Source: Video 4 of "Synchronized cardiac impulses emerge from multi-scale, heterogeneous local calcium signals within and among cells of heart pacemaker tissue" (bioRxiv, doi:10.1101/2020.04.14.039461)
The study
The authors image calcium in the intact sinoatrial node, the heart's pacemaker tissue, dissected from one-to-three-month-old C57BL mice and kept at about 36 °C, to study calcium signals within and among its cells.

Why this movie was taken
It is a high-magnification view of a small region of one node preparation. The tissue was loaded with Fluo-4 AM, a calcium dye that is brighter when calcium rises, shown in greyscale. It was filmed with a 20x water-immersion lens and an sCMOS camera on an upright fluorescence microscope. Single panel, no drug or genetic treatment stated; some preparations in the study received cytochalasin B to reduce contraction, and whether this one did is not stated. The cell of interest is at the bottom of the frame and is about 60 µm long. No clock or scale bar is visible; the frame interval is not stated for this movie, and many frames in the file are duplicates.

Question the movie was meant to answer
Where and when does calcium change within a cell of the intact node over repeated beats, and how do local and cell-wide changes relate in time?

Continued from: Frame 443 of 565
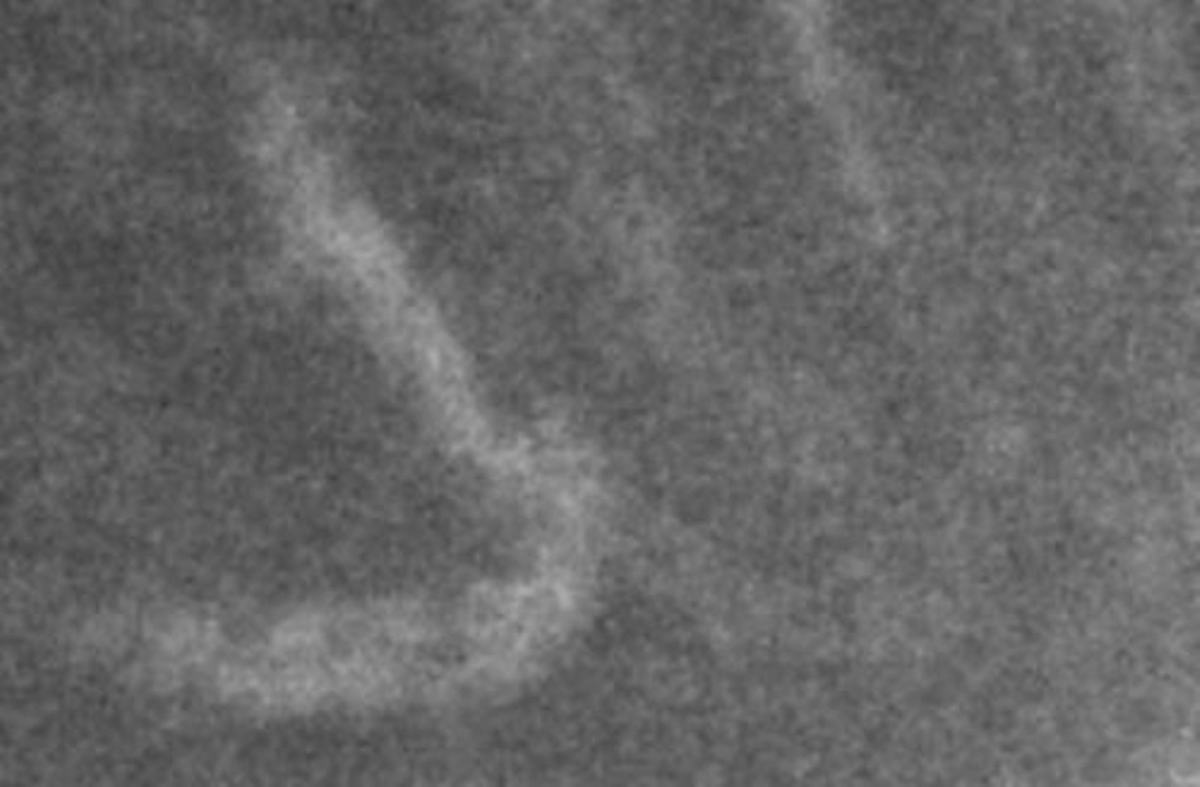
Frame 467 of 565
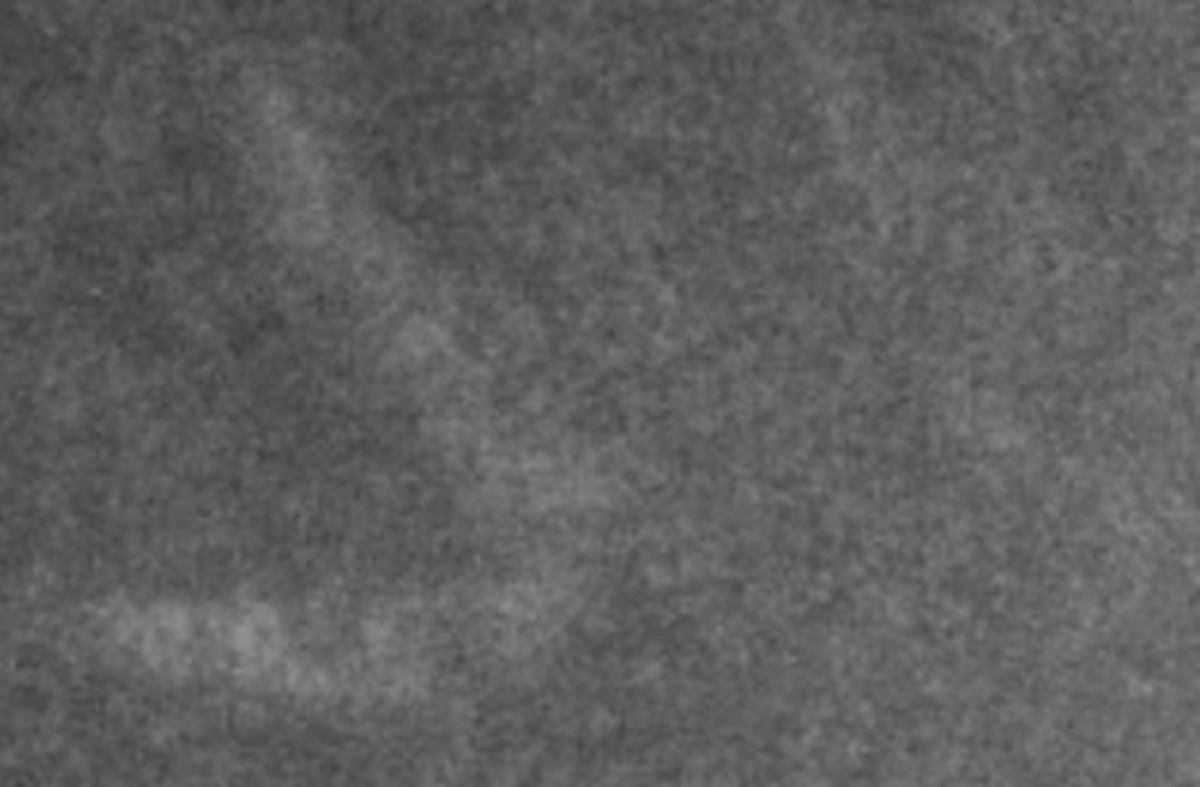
The sixth shared transient peaks and clears, probably as SERCA and the exchanger overtake L-type entry and ryanodine-receptor release that are shutting down. The long neighbour, distant thin cell, broader, fainter cells and short process off the bend all strengthen, then fade together over more steps than the rise took. The bend peaks and dims with the long neighbour, as it rose with it, so the two behave as one excited stretch.

The cell of interest gains mostly in its far half, which starts several frames after the neighbour and climbs about threefold, while the stretch toward the bend barely gains and then dims. Its preceding wave therefore left releasable calcium, probably least where it had just passed. The bend's base, which the wave only began to enter, again gives a large transient together with the bend, set off by that dim stretch; its ownership remains open.

The far end is last to clear for a sixth time. Its remaining patches show no definite rise, so they fit residual calcium better than a new release cycle.

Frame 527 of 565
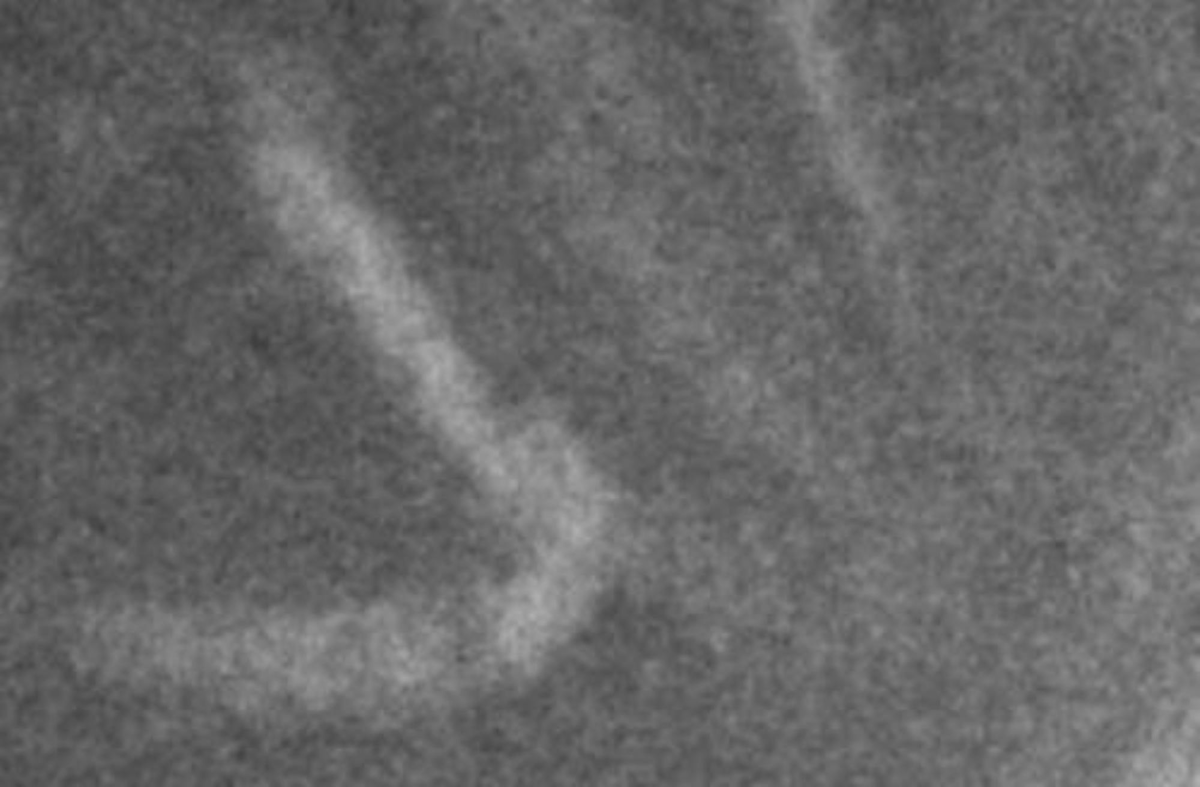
The cell of interest sends its seventh cycle of local release toward the bend as a wave, before another shared transient, probably an action potential. Clearance first takes all the cells almost to background, the far end last. Fluo-4 then returns faintly along the cell of interest and strengthens. Its leading edge travels nearly 19 µm at about 0.6 µm per frame and brightens as it reaches the bend's base, probably as ryanodine receptor clusters recruit the next. The front is still moving when the beat arrives, so the dark bend above it cannot fix the border.

Meanwhile the long neighbour releases from a site nearer the bend than its earliest waves, a second patch appears farther out, and the first lengthens toward the bend. Next, the thin cell slightly ahead, that cell, the bend and the broader, fainter cells are all lit, while the cell of interest evens out and dims toward the bend, probably where stores were just spent.

The opposite-corner tissue completed another full transient while these cells were quiet, then fired again a few frames before this beat. Its rhythm is almost twice as fast as theirs, so the overlap here is probably coincidence or loose coupling.

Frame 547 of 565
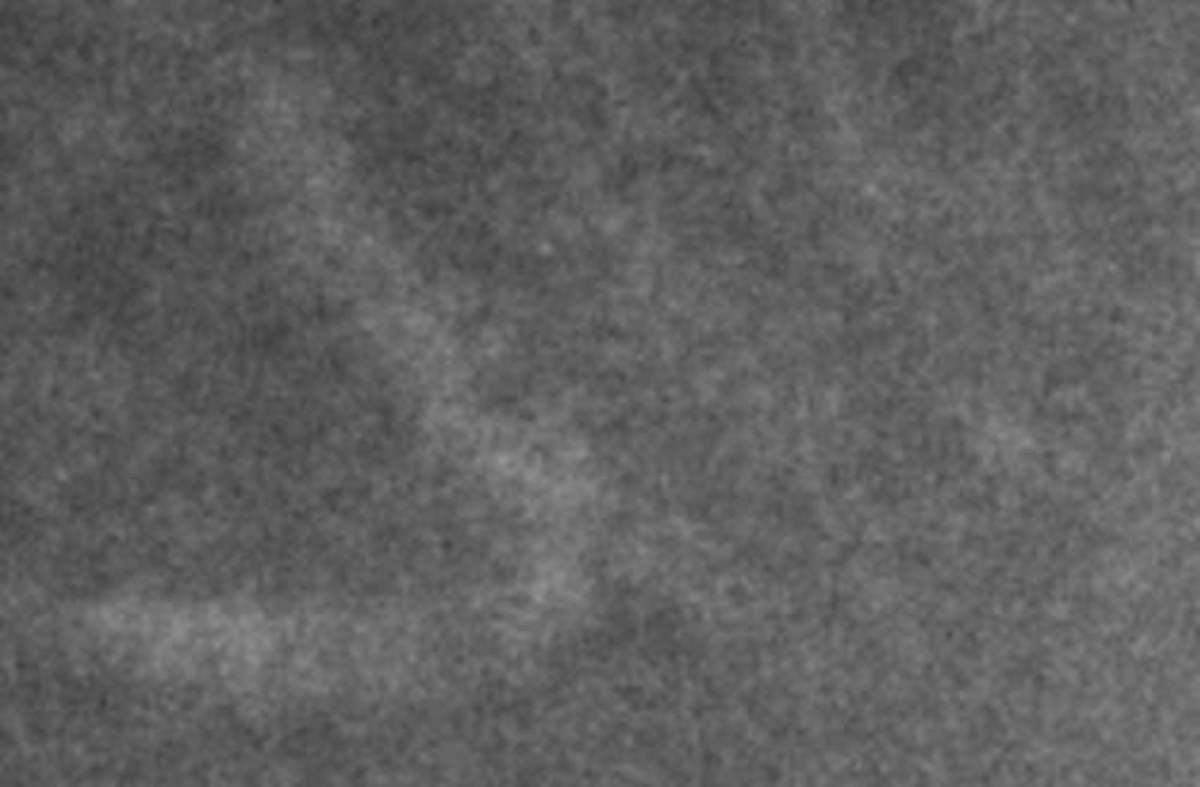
The seventh shared transient peaks and clears, probably as SERCA and the exchanger overtake L-type entry and ryanodine-receptor release that are shutting down. The long neighbour and bend strengthen briefly, joined by the broader, fainter cells and the short process off the bend, before all fade toward background.

The long neighbour clears nearly evenly: its distant part, its middle and the bend pass half of their peaks within about three frames of one another. Uptake and extrusion therefore seem similar along this stretch, whatever the place where release began. The part its wave had just crossed looks dimmer during the fall mainly because its transient was lower.

The cell of interest evens out, then dims toward the bend while its far end stays brighter, last to clear for a seventh time. Wave-depleted stores on the bend side and prolonged release or slow uptake at the far end remain the likeliest causes. The opposite-corner tissue dims while these cells are still bright, so its timing is only loosely tied to theirs.

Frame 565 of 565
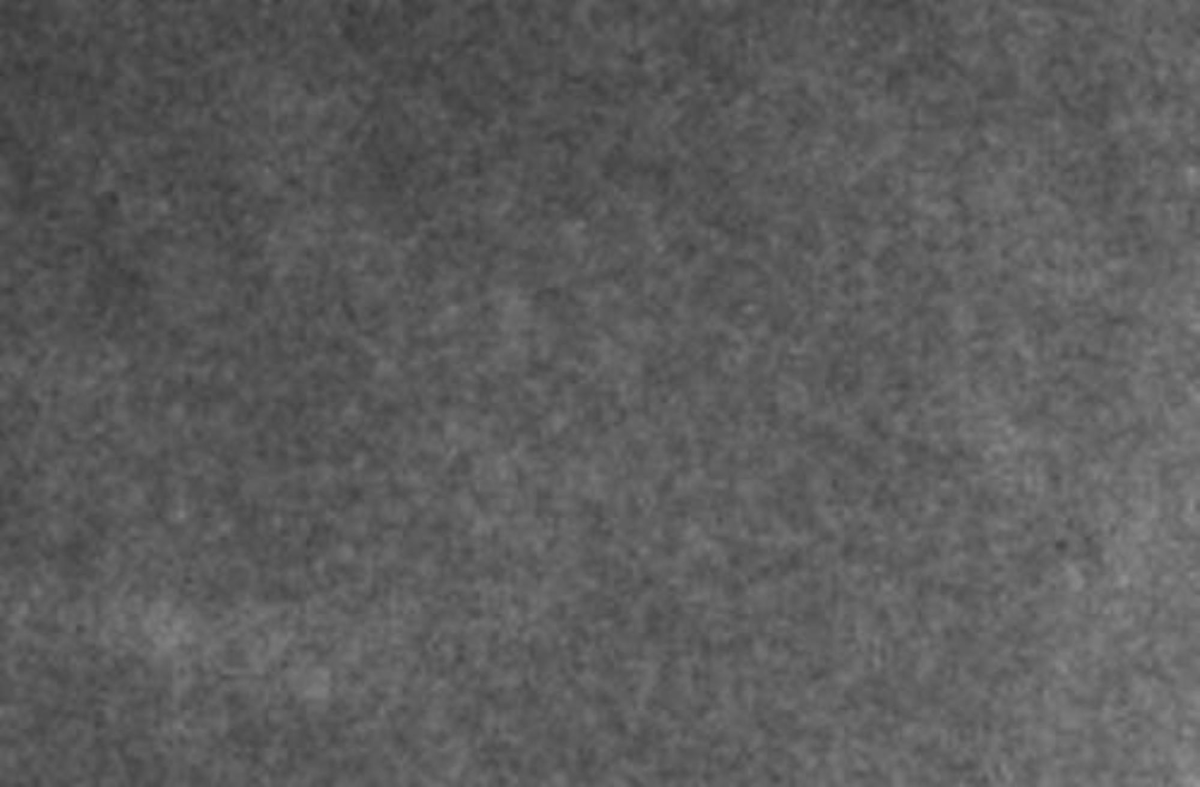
The cells finish clearing their seventh shared transient, probably as SERCA and the sodium-calcium exchanger remove calcium faster than leak and residual release supply it. The long neighbour sinks almost to background first along its middle, while its distant part and the bend linger faintly. A compact spot in its lower part, seen after earlier beats, outlasts its surroundings and then fades without a clear rise, fitting slow local clearance or a fading release site.

The cell of interest loses Fluo-4 signal from the bend side, leaving its far end last again. That remnant breaks into two weak patches, one nearer the middle; a similar patch began the sixth cycle, but the movie ends before this one can declare itself.

Local release precedes all seven shared transients in the cell of interest and, from the second beat on, in its neighbour too. It usually spreads as slow waves whose starting points shift between beats. That order fits a contribution to pacemaking, but voltage was not recorded, so cause remains unproven. In the same time the opposite-corner tissue has fired twelve transients, so this small field holds at least two rhythms.

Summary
Pacemaker cells in the node alternate between local calcium release, probably through ryanodine receptors, and transients shared across neighbours, most likely driven by action potentials admitting calcium through L-type channels. SERCA and the sodium-calcium exchanger then presumably clear calcium before the next cycle. These mechanisms come from other work, where such releases activate exchange current and speed diastolic depolarization [PMC3695077]; Fluo-4 shows only their calcium outcome.

The movie contains seven such cycles. Shared transients begin near frames 35, 110, 200, 286, 367, 441 and 525, 75–90 frames apart (mean about 82); the unstated interval prevents conversion to a rate. Before each, the cell of interest releases calcium at separate sites that often enlarge and join, usually as waves moving about 0.4–0.6 µm per frame (frames 109, 199, 365, 441, 527). From the second cycle on, the long neighbour also releases, mostly as a slow wave of about 0.3–0.4 µm per frame, then brightens along its whole length within one or two steps. The distant thin cell is usually up to a frame ahead and the short process off the bend about a frame behind. All these cells then fade, the far end of the cell of interest last. Tissue in the opposite corner keeps a separate rhythm, twelve transients in the same time.

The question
The movie answers this partly. It clearly shows where and in what order calcium changes: release starts near the middle, far end or bend side of the cell of interest, varies in origin and direction, and precedes every shared transient. Frames 35, 109, 199, 287, 365, 441 and 527 show the build-up; 37, 111, 201, 367 and 443 show the shared rise. The slow waves and the abrupt shared rise are distinct processes: waves need some thirty frames for 10–20 µm, while tens of micrometres of neighbour rise with no measurable delay along them. Local and cell-wide signals still overlap in the cell of interest, and its far half sometimes rises four or five frames after the neighbour. Without voltage, drug tests or a known frame interval, the movie cannot show that local release triggers beats, or give absolute delays.

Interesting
1. A region that has just released gives a smaller transient when the beat comes. The bend's base peaks at 53–64 brightness units above background when waves had barely reached it (beats 1, 5, 6) but 34–51 when one had just entered it (beats 2, 3, 4, 7). The long neighbour and thin cell show the same in beat 3. A high baseline would hide a gain but not lower the peak, so partly spent stores or refractory receptors are likely. I am fairly confident of the pattern, less of the cause. A store-calcium indicator, or caffeine applied before and after a wave, could separate these.

2. The far end of the cell of interest clears last within that cell in all seven cycles, even as wave direction varies. It is also released late, so it may simply have more calcium left, or less SERCA or exchanger activity. The pattern is secure; the cause is not, since dye content could contribute. Ratiometric calcium imaging, with SERCA and ryanodine-receptor staining of the same cell, would test this.

3. Opposite-corner tissue fires about every 45 frames, close to but not exactly twice as often as the other cells, and leads or trails the shared beat by anything from 13 frames before to 15 after. Another movie of this study likewise shows edge tissue at about 43 frames beside a cluster at about 84. Node communities firing at different rates have been described [PMC9780451]. The separate rhythm is secure; whether the tissue is pacemaker or atrial, and how weakly it is coupled, is unknown. Simultaneous voltage and calcium imaging over a wider field, with cell-type markers, would test this.

